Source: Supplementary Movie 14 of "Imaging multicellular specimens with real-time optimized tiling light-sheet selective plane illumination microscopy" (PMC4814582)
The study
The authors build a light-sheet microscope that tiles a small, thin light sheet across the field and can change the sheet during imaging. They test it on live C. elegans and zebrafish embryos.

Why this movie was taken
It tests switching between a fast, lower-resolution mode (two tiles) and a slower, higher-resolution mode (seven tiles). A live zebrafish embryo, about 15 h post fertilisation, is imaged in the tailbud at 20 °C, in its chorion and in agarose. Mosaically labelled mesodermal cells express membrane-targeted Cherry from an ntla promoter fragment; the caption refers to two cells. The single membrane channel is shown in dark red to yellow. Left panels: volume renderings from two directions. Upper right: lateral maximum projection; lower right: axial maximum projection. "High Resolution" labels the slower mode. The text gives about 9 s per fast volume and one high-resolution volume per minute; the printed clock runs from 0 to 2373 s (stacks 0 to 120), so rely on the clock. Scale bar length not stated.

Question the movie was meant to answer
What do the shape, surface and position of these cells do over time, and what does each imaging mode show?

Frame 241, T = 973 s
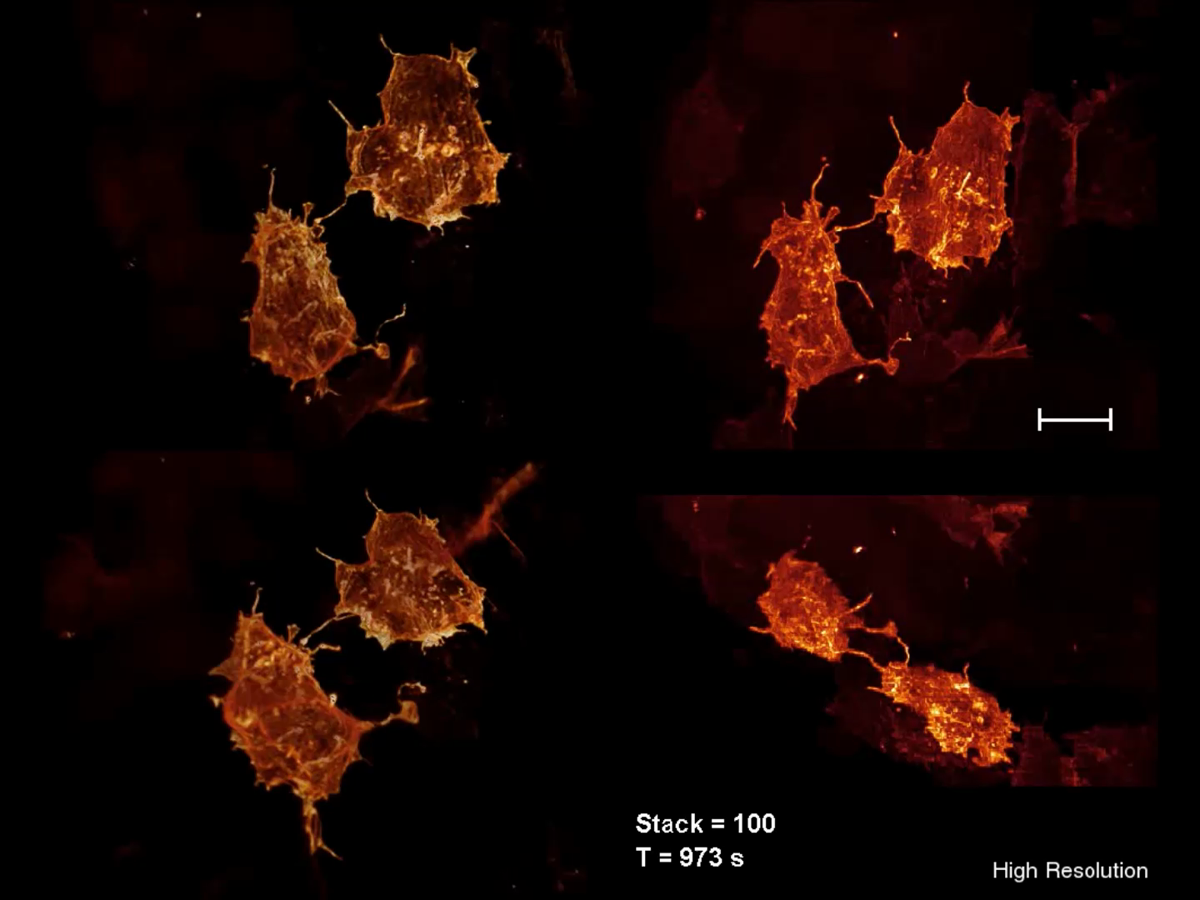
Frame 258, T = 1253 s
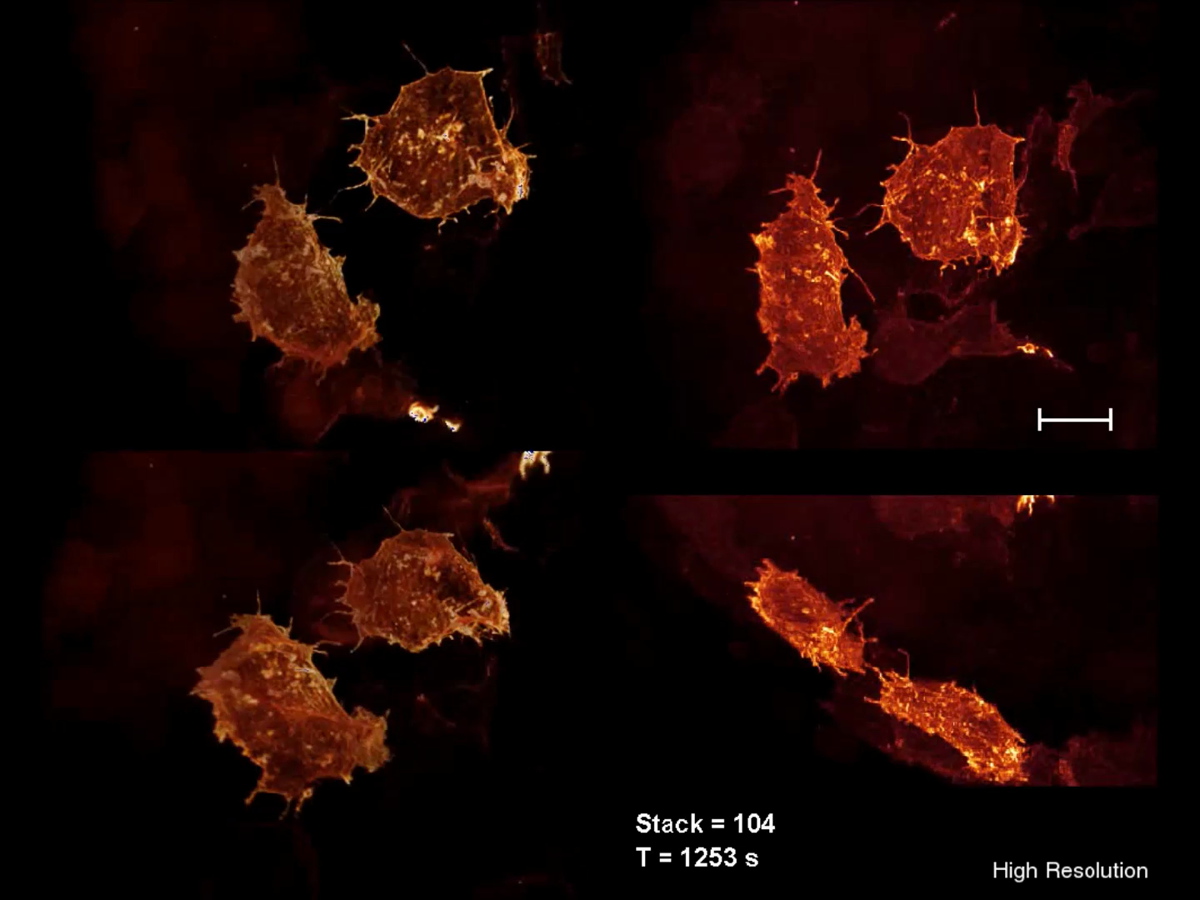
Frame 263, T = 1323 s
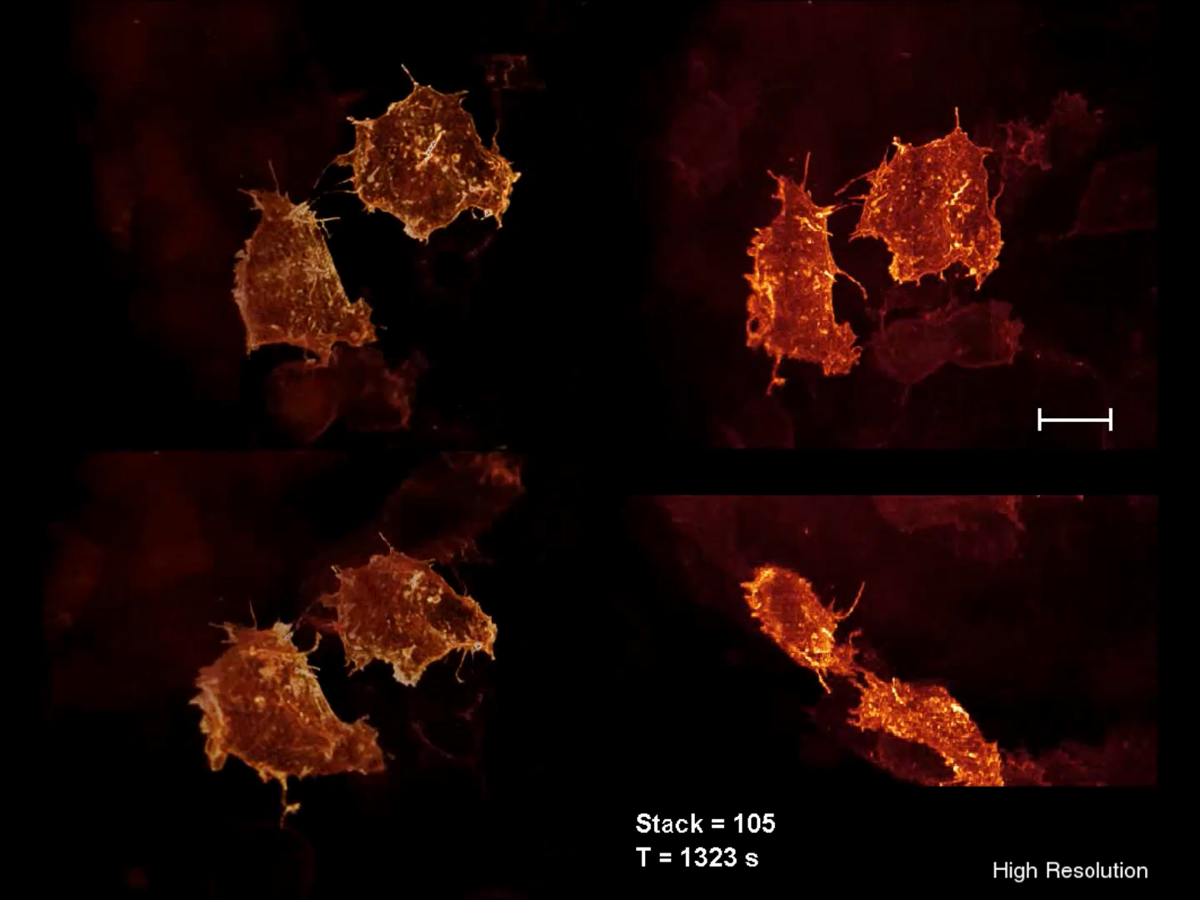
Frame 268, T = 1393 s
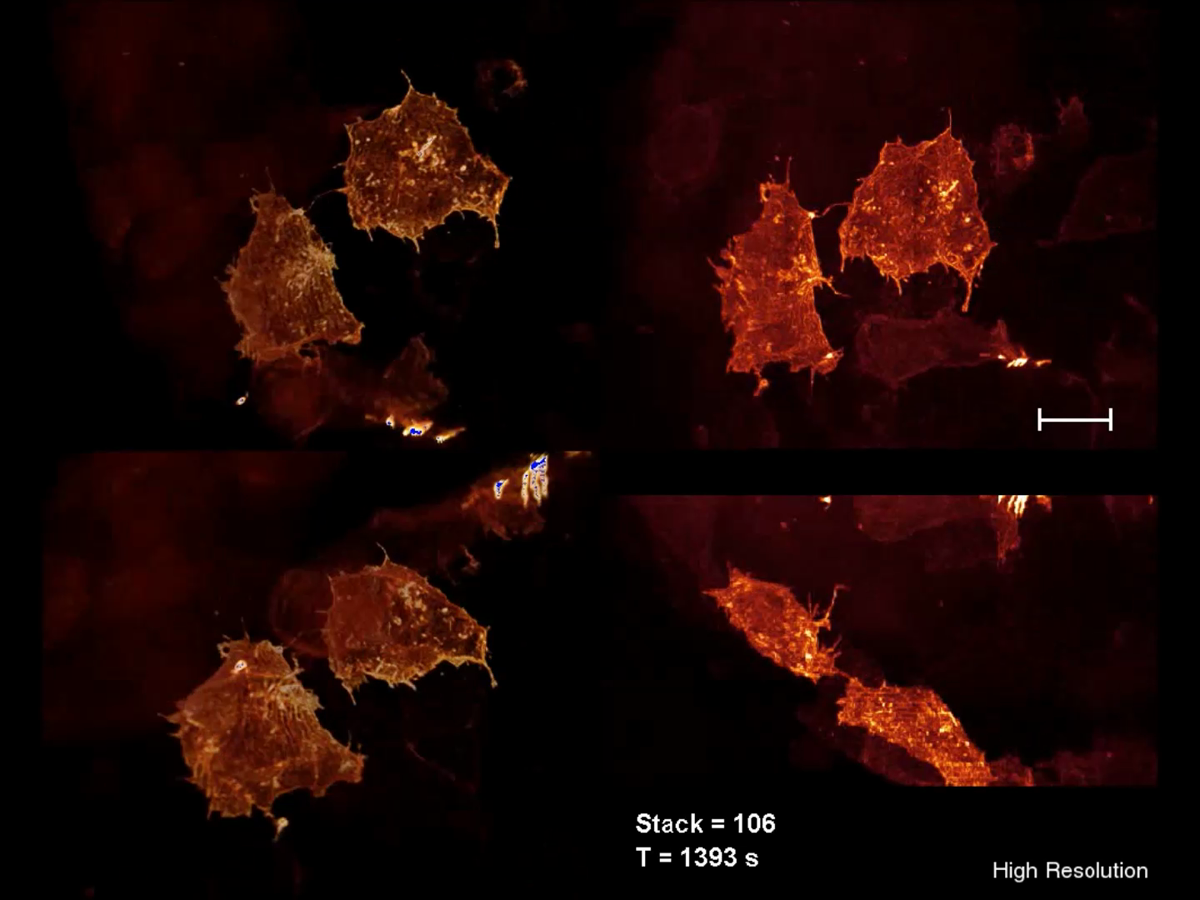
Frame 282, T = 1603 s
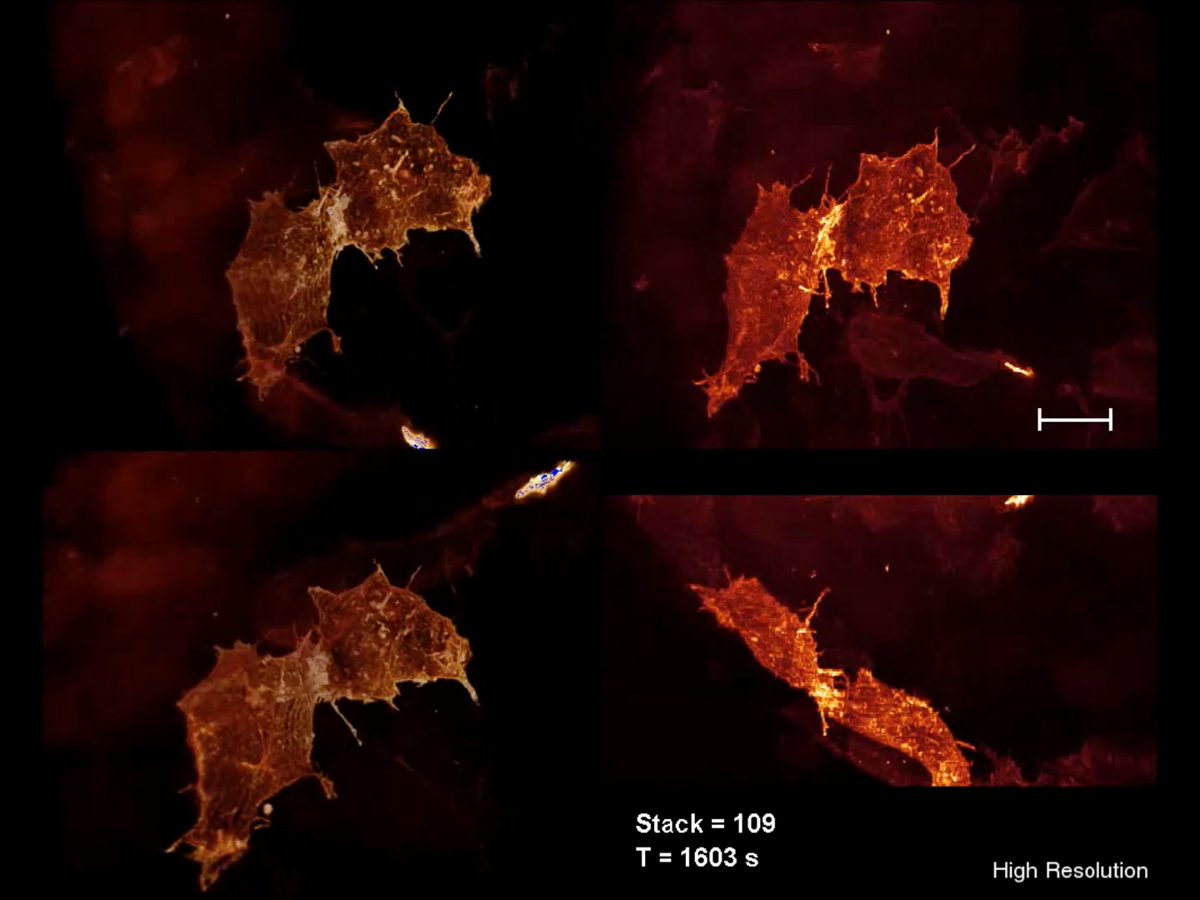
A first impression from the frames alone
A dim cell lies at the gap while the pair is apart, possibly intercalating. High-resolution volumes show a faint cell below the gap. In the lower rendering at 1393 and 1533 s a faint rounded outline appears in or behind the space between the bright cells, and it is much less evident once they rejoin. The notes treat separation as intrinsic to the pair. Inference: a neighbour may wedge between them and later slide out or deeper, so parting and rejoining could be a local neighbour exchange. Overlap in projection could produce the same impression, and the fast mode would show this dim cell poorly.

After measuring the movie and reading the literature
Dim neighbour cell only appears to fill gap
A faint cell that seems to sit between two separated zebrafish tailbud cells lies roughly 10 micrometres or more away in depth in all eight volumes checked while the pair was apart, so it only looks as if it fills the gap; whether an unlabelled cell does so cannot be seen.

Two limits come first. The original z-planes are not available, so the direct test, looking plane by plane, cannot be run. And only some cells carry the label, so an unlabelled cell in the gap would be invisible.

Two bright mesodermal cells in the zebrafish tailbud part and later rejoin. The first reader saw a faint cell near the gap and asked whether it had wedged them apart. The faint cell is real. In the lateral view it lies below and right of the gap from 973 to about 1880 s, with a bright tail.

It is not in the gap while the pair is apart at high resolution. The lateral projection keeps the brightest point at every depth, so a labelled cell in the gap must show. In 8 of 8 volumes (973-1463 s) the gap was much darker than the dim cell, and what crossed it was nearly all thin filopodia. The axial view gives depth: in the same 8 volumes the dim cell's profile matched the shallow part of the volume, 75 px or more above the gap, about 10-15 um if the scale bar is 10 um. The two renderings show it on opposite sides of the pair at the same moment. In 5 of 5 fits of the oblique view, a cell at gap depth would not appear where the rounded outline is seen.

Some measurements disagree. As the pair rejoins, profile matching prefers deeper bands in 5 of 5 volumes, although brightness still favours a shallow position in the first three. Two of five view fits miss the outline even with the dim cell at the top face. The dim cell's depth after rejoining, and why it becomes less evident, remain open.

The gap opened earlier, by 569-641 s, in the fast mode. The dim cell was not evident then and appears with the first high-resolution volume, so its absence may reflect the mode. A second, deep dim cell reaches toward the gap but was already there at 0 s; its lateral position is unresolved.

Movie 15 is the same pair and Movie 16 is not comparable, so nothing repeats independently. Fig. 5d shows the dim cell clear of the gap without comment; the supplement does not show it. Frequent neighbour exchange is already described in this tissue. What opens the gap is untested. Verdict: dim cell seen, position in the gap a projection effect, intercalation not supported.

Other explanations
(a) D1 wedges between the pair and drives the gap: about 3%. Contradicted for 973-1463 s (8 of 8 stacks); before 973 s not properly tested.
(b) A second, deep dim cell beneath the right-hand cell intrudes: about 5%. For: its tip extends past the right cell's left edge in the axial view, in 24 of 24 fast frames and 14 of 14 high-resolution stacks measured. Against: it does so already at 0 s with the pair joined and persists after rejoining. Its lateral position is unresolved: the search and a profile match were both inconclusive, so contact with the lower gap margin is possible.
(c) An unlabelled cell fills the gap: cannot be tested with mosaic label (Methods); compatible with the best explanation.
(d) The pair's own protrusion and retraction: untested as a cause.

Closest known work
Nearest opened: PMC12633790 (passages): describes the zebrafish mesodermal progenitor zone as fluid with frequent neighbour exchange, and measures packing and exchange in the PSM with membrane and extracellular labels. Same tissue context; it sees all cells, this movie only a mosaic. PMC2231375 (opened, passages): cadherins in tailbud rearrangement; no gap-wedging neighbour in those passages. PMC9812792 (not opened, abstract): foam-like PSM mechanics. Left as new: nothing biological; only the correction that the apparent position comes from viewing angle.

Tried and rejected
Gap masks in checks broke in several stacks; replaced by better masks in a check (8 stacks). Orthographic view fits were poorly constrained; repeated with five landmark sets. Withdrawn from my first draft: that D1's position is independent of gap width (the early D1 outlines caught mainly its tail, a check, so this was not measured), and that D1 fades by drifting out of the volume. The deep cell's lateral position stayed unresolved. Half-maximum depth of D1 was usable in only some stacks.

